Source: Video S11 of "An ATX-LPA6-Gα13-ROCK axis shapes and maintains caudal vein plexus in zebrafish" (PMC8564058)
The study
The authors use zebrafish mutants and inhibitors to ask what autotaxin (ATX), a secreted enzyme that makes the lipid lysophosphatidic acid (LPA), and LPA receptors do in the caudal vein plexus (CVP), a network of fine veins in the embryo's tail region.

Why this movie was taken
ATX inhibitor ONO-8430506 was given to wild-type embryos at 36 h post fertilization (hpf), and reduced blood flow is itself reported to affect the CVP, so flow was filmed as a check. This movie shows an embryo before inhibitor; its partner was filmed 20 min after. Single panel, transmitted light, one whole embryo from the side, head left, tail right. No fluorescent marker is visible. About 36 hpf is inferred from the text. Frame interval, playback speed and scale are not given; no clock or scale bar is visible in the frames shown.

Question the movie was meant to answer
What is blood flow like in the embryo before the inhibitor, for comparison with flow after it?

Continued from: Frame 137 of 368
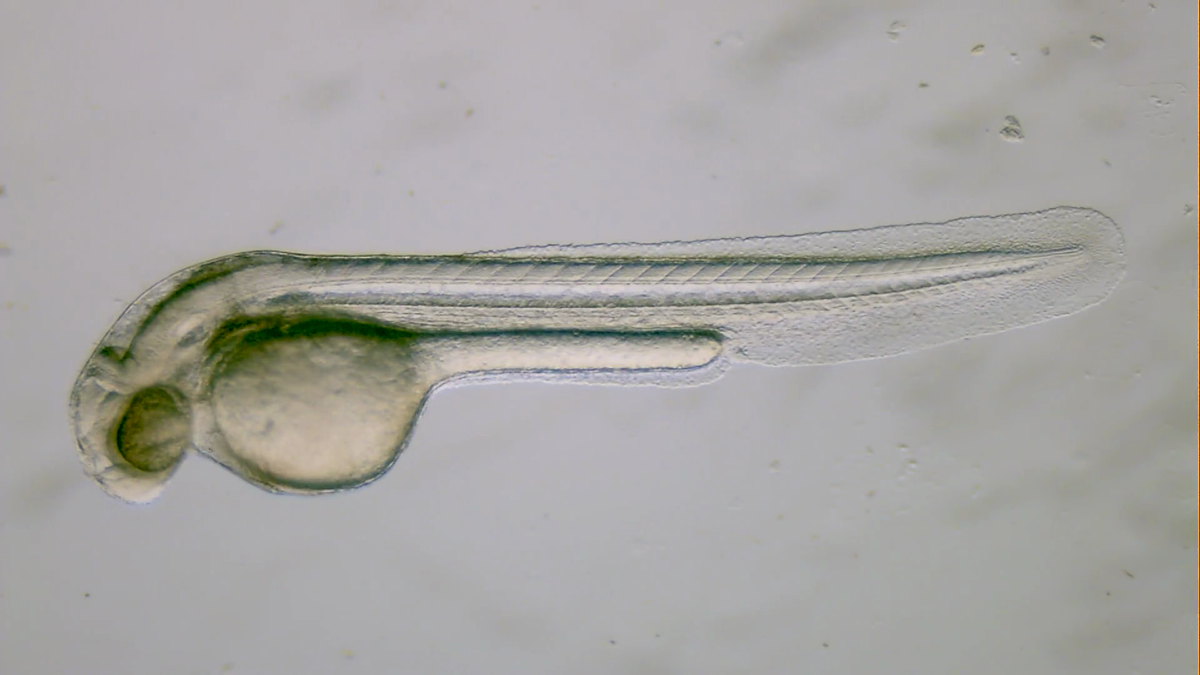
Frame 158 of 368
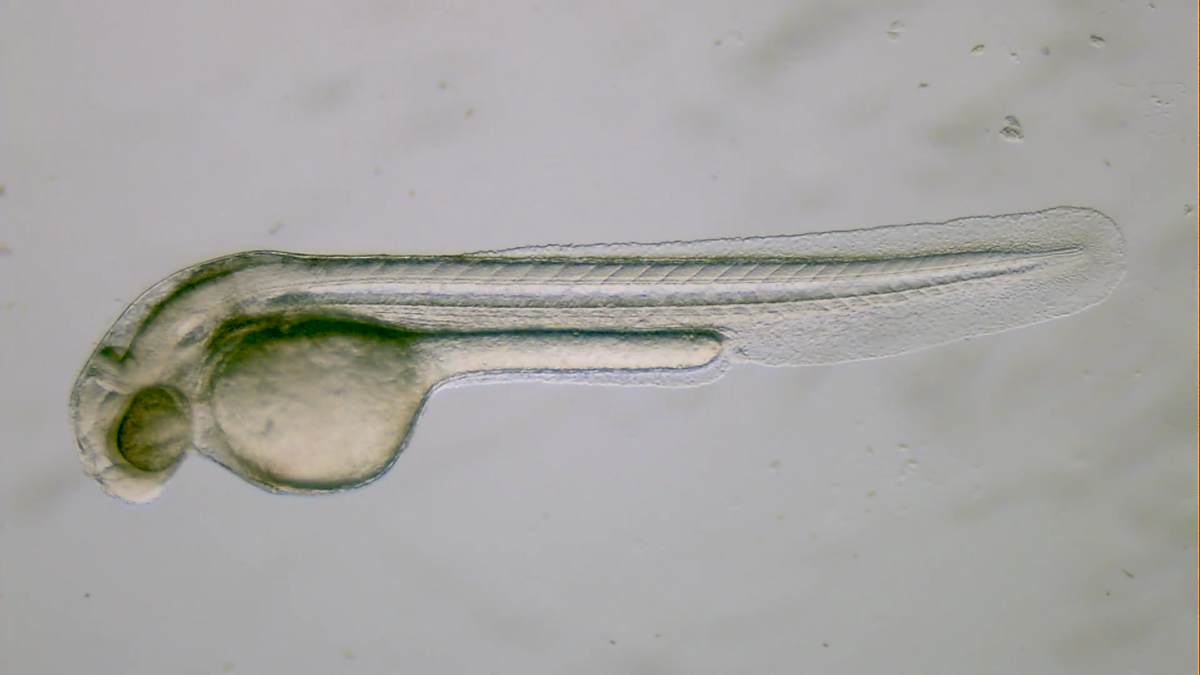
The heart and circulation continue unchanged, with a contraction around frame 147 and the next one beginning at the end of the interval. Red cells still move tailward in the aorta and headward in the plexus and cardinal vein.

The trunk and tail muscle have stayed still in every interval while the heart works, so the quiet is confined to skeletal muscle. In other zebrafish, the spontaneous coiling of the first day has largely faded by about 36 h, and embryos then mostly move when touched, so this fits the inferred age without requiring an anaesthetic. If one was used, it would matter: tricaine, which blocks sodium channels, lowered red-cell velocity in zebrafish treated from 30 h (PMC8318303). Any such slowing would already be part of this baseline, so the flow comparison is fair only if both movies were made under the same conditions. The dark fleck on the yolk stays in place.

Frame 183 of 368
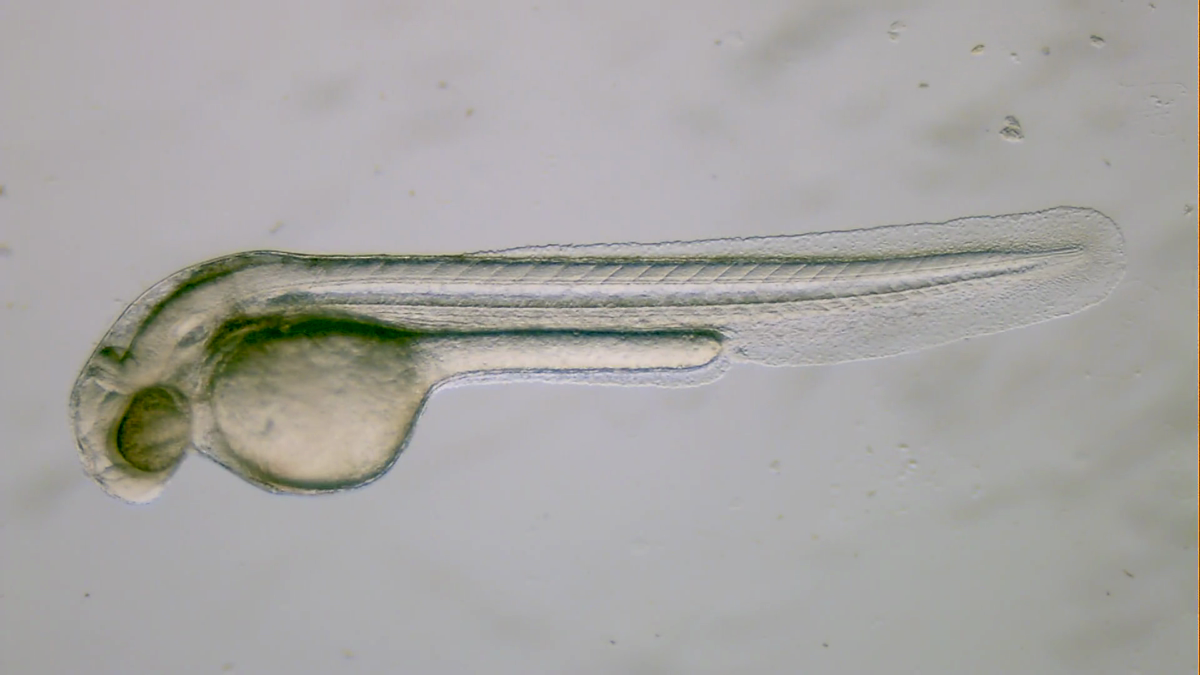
The heart shows its filling and emptying clearly here. The chamber is flat at frame 170, a clean dome by frame 174, darker and blood-tinted at frame 179, and flat again by frames 181-182; an earlier contraction falls near frame 159. In other zebrafish of about this age, circulating red cells already carry haemoglobin, so a chamber filling with blood should absorb more light, which explains the darkening just before each contraction. The wall then closes within about two frames, so emptying is much quicker than filling.

Red cells keep passing tailward in the aorta and headward in the plexus and cardinal vein, so these contractions do move blood. The dark fleck on the yolk stays in place and the trunk muscle is still.

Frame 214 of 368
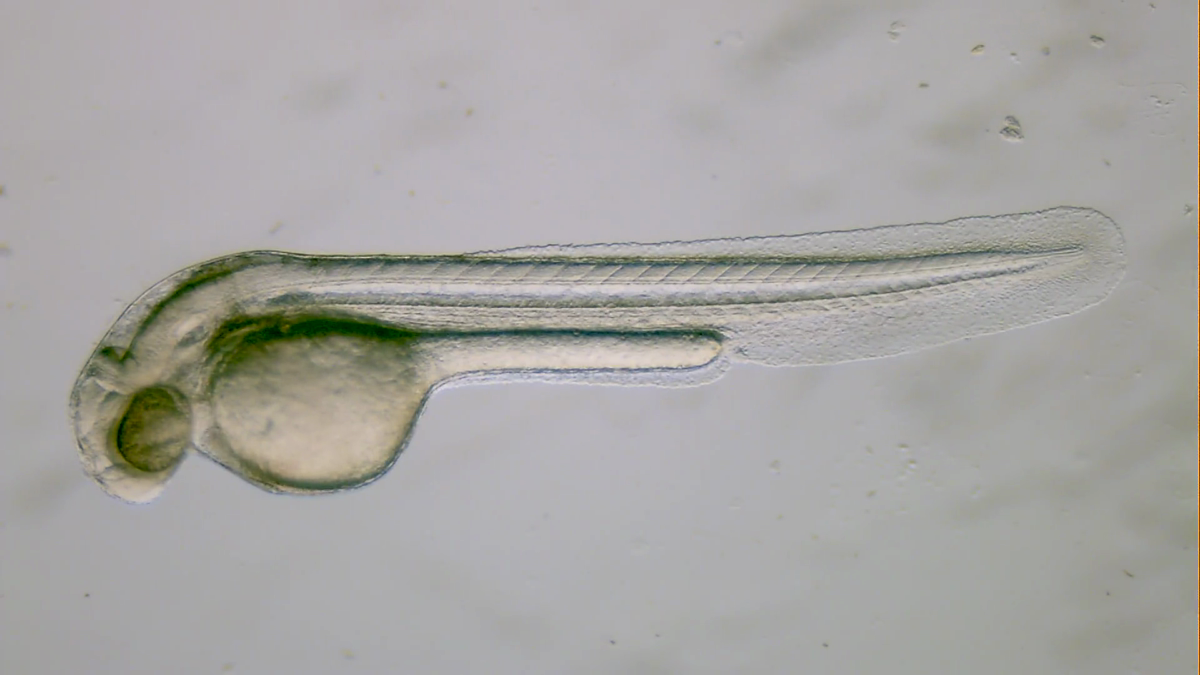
The circulation remains steady, with contractions around frames 194 and 205 and the same darkening of the chamber before each one. Red cells move tailward in the aorta and headward in the plexus and cardinal vein, and the stream along the yolk margin drifts clearly toward the heart. The dark fleck on the yolk and the trunk muscle do not move.

The constant path of the blood shows that the plexus is not being rebuilt on this timescale. In other zebrafish, endothelial sprouts extend and fuse over tens of minutes to hours, whereas a change in pumping can alter flow within seconds. This is why a flow check soon after inhibitor is useful: it could catch a circulatory effect before slower changes in vessel shape confuse cause with consequence.

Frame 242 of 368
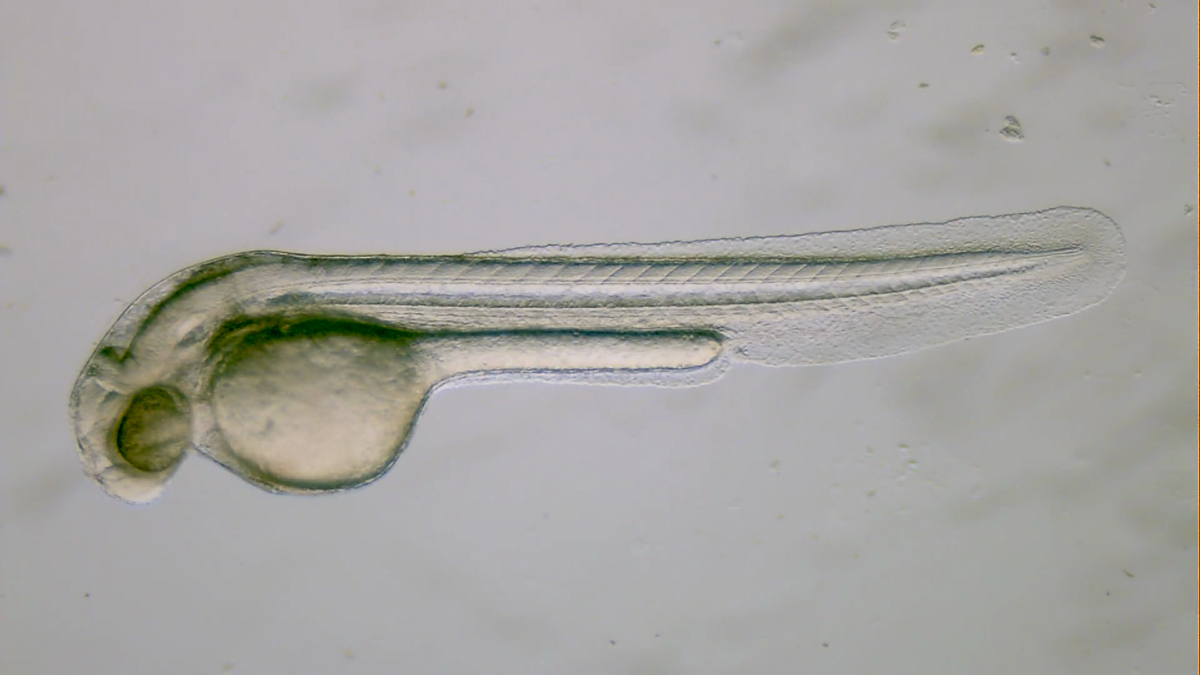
The heart contracts around frames 216, 228 and 239, and blood keeps its course tailward in the aorta and headward in the veins. In about twenty beats no interval between contractions has differed from the others by more than a frame, so there is no sign of skipped or irregular beats before the inhibitor.

The dark fleck on the yolk keeps both its position and its contrast, so it is neither carried away nor fading.

The dense band along the top of the yolk also stays constant. It is probably thick yolk and overlying tissue bending and absorbing light, and its darkness should not be taken as pooled blood, since the vessels above it carry moving cells throughout. The trunk muscle is still.

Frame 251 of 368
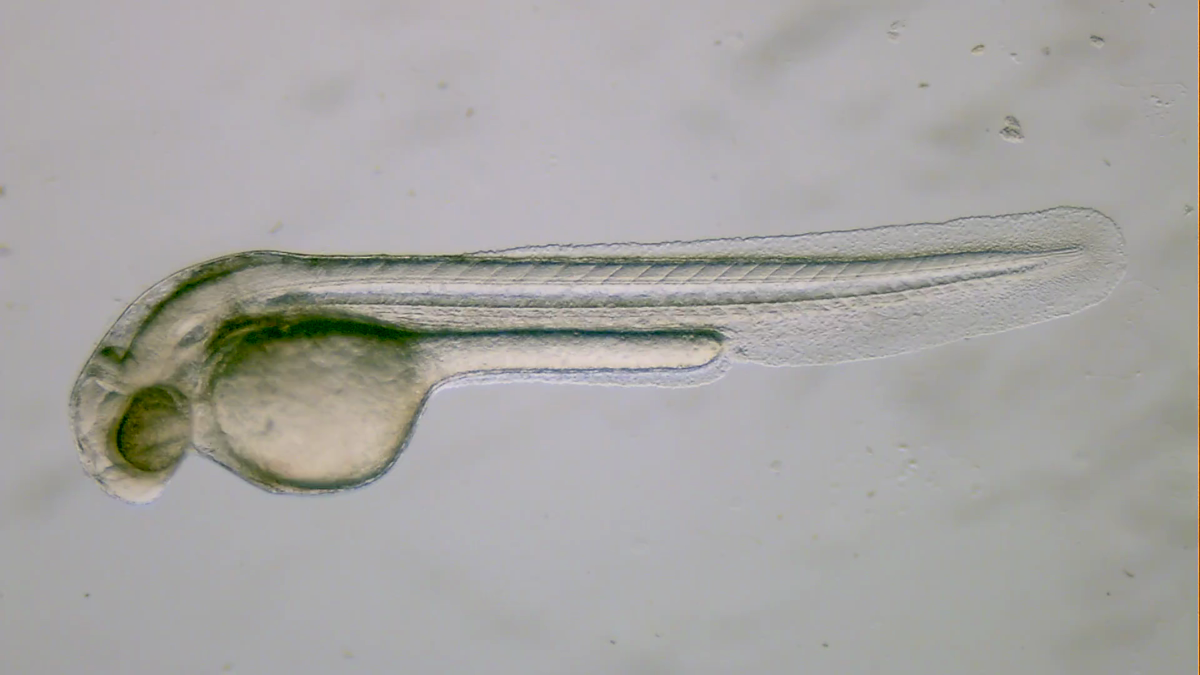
Blood flow and heartbeat continue without interruption; the chamber fills through the interval and flattens around frame 251. Red cells in the aorta still move tailward. A slight change in texture across the whole field between frames 250 and 251 also affects the empty water, so it comes from the recording and is not a muscle twitch. The dark fleck on the yolk keeps its place and contrast.

The partner movie's timing makes biological sense. In mice, circulating LPA is cleared within minutes, and in rats formation of most plasma LPAs was already inhibited 30 min after an oral dose of this inhibitor (PMC3991570). If the inhibitor enters zebrafish tissue and LPA turns over similarly here, 20 minutes could be long enough to reveal an early effect of LPA loss on heart or vessels. It would not rule out a slower decline in flow later in the treatment.

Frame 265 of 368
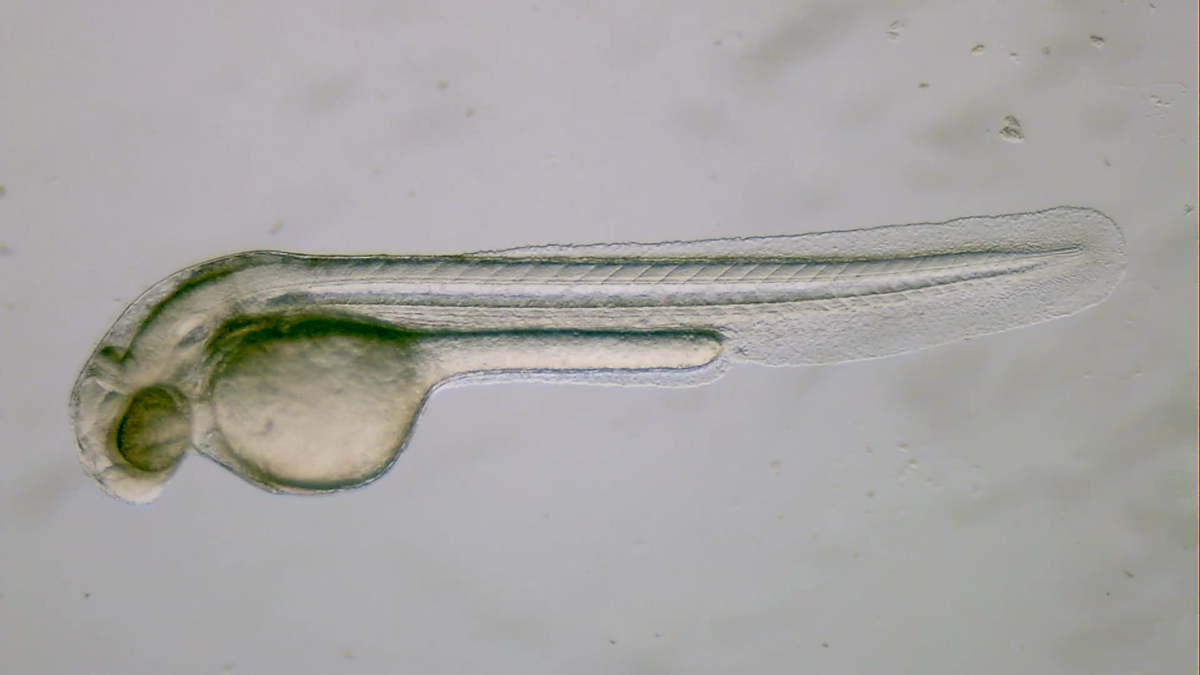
The circulation stays on its baseline, with a contraction around frame 262 and the usual refilling after the one before it. Aortic red cells again surge and slow with the beat, and blood continues headward in the plexus and cardinal vein. The dark fleck on the yolk keeps its place and the trunk muscle is still.

If the partner movie did show altered flow, the age of the vessels would help narrow the cause. In adult mammals, LPA can change the tone of arteries partly through their smooth muscle, but vascular mural cells had not been found in zebrafish embryos younger than 72 h in one study (PMC2892519). A rapid drop in flow at 36 h would therefore more probably come from weaker pumping or from endothelial cells narrowing the channels than from smooth muscle contraction.

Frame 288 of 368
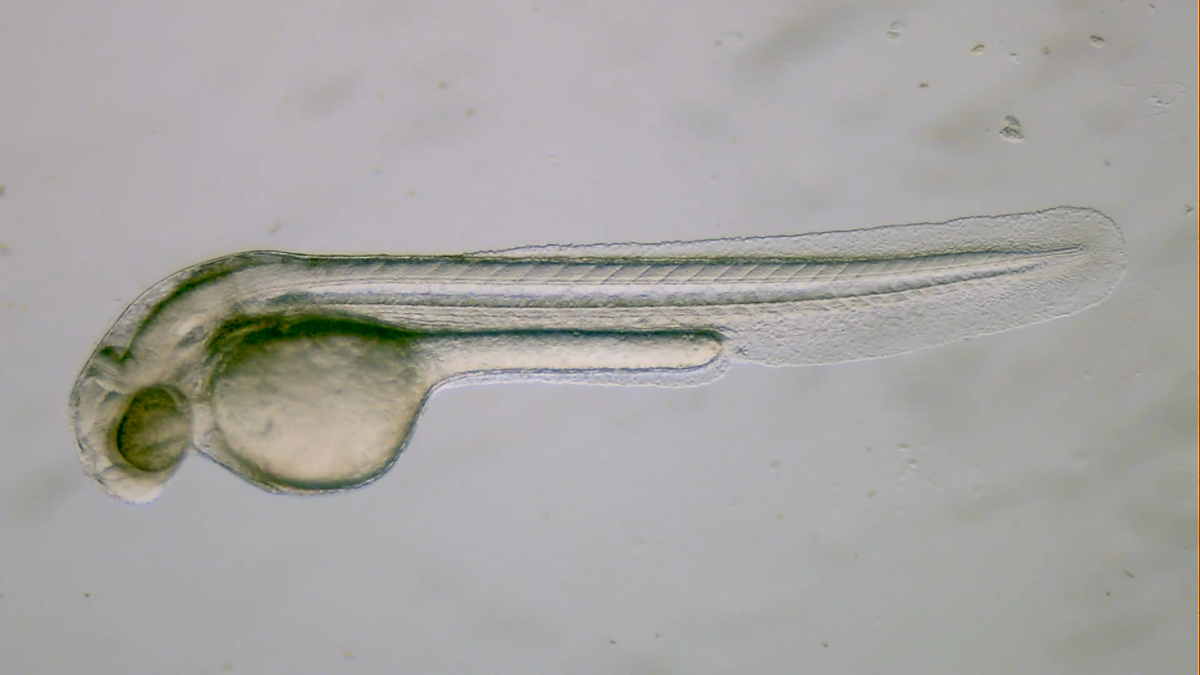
The heart contracts around frames 274 and 285, and the blood circuit keeps running: tailward in the aorta, headward through the plexus and cardinal vein, and toward the heart along the yolk margin. The dark fleck on the yolk stays in place and the trunk muscle is still.

A perfused plexus at this stage helps explain why the authors needed a flow check. In other zebrafish, Bmp2 signalling guides the venous cells that build the plexus (PMC7518251), while blood flow influences its later remodelling; suppressing heart contraction left a plexus that failed to divide into thin veins (PMC5378338). The plexus here is already in that flow-sensitive period, so a drug that weakened circulation could alter the veins even if LPA did not act on endothelial cells directly.

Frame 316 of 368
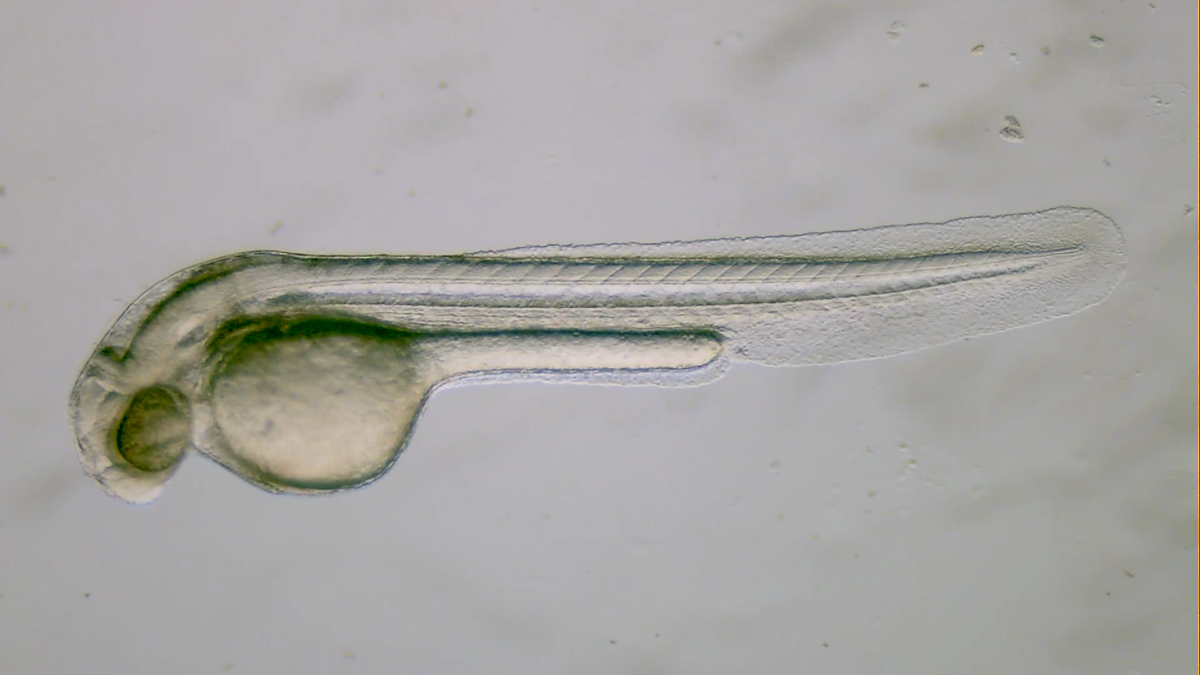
The heart keeps its rhythm, contracting around frames 297 and 309, but the blood it delivers is not shared evenly through the tail. Within the plexus, red-cell movement is clearest in the ventral channel and weaker in the dorsal one, although both carry cells headward. No moving cells can be picked out in the vessels between the muscle segments; these may not yet carry blood, or may carry too few cells to show at this magnification.

Even a steady heartbeat would therefore not settle whether the whole plexus is perfused equally. In other zebrafish, the difference in red-cell speed between neighbouring branches of this plexus grows until the slower one is pruned (PMC8318303). A drug could change the local pattern of flow with little change in heart rate, and a closer view of the tail veins would be needed to measure that. The dark fleck on the yolk and the trunk muscle do not move.

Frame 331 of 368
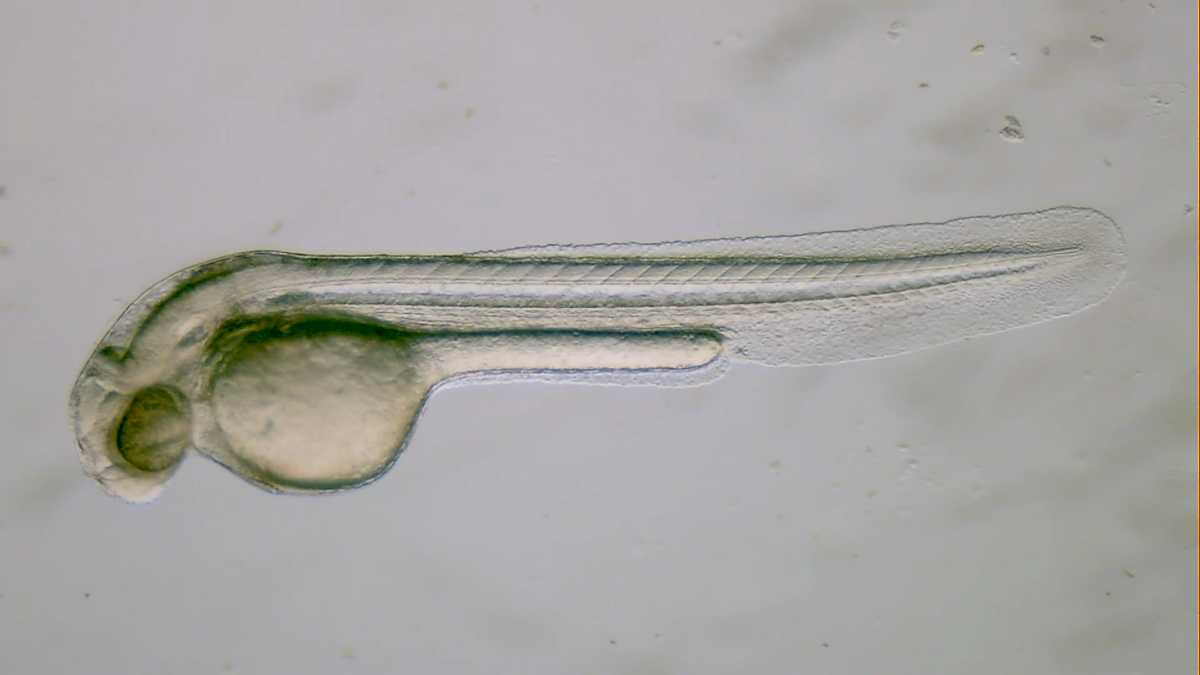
The circulation is unchanged, with a contraction around frame 320, the usual refilling, and red cells moving tailward in the aorta and headward in the plexus and cardinal vein. The dark fleck on the yolk stays in place and the trunk muscle is still.

Temperature could confuse the comparison of this rhythm with the partner movie. Zebrafish do not regulate their body temperature, and in other embryos the heart's pacemaker slows as the water cools. An embryo taken from a 28 °C incubator to a cooler microscope stage could therefore lose heart rate over 20 minutes without any effect of autotaxin inhibition. The recording temperature is not stated, so an untreated embryo filmed over the same period would help separate cooling from drug action.

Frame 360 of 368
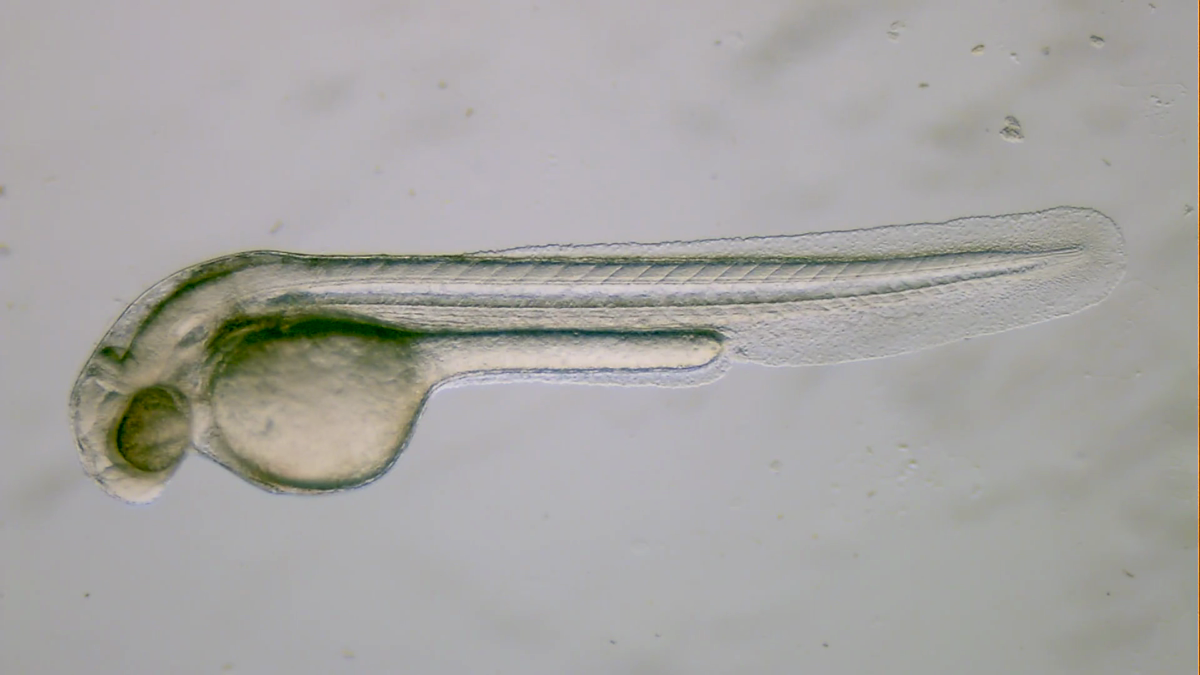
The heart contracts around frames 332, 344 and 355, still eleven or twelve frames apart, so pumping near the end of the movie is as regular as at the start. Blood continues tailward in the aorta, headward in the plexus and cardinal vein, and toward the heart along the yolk margin. The dark fleck on the yolk keeps its place and the trunk muscle is still.

This stability has a use. Handling and bright light can disturb an embryo's heart, but no drift in rhythm appears over about thirty beats, so the embryo was in a settled state while it was filmed. The movie is short, however, and cannot show whether the rate would hold for the 20 minutes that separate it from its partner.

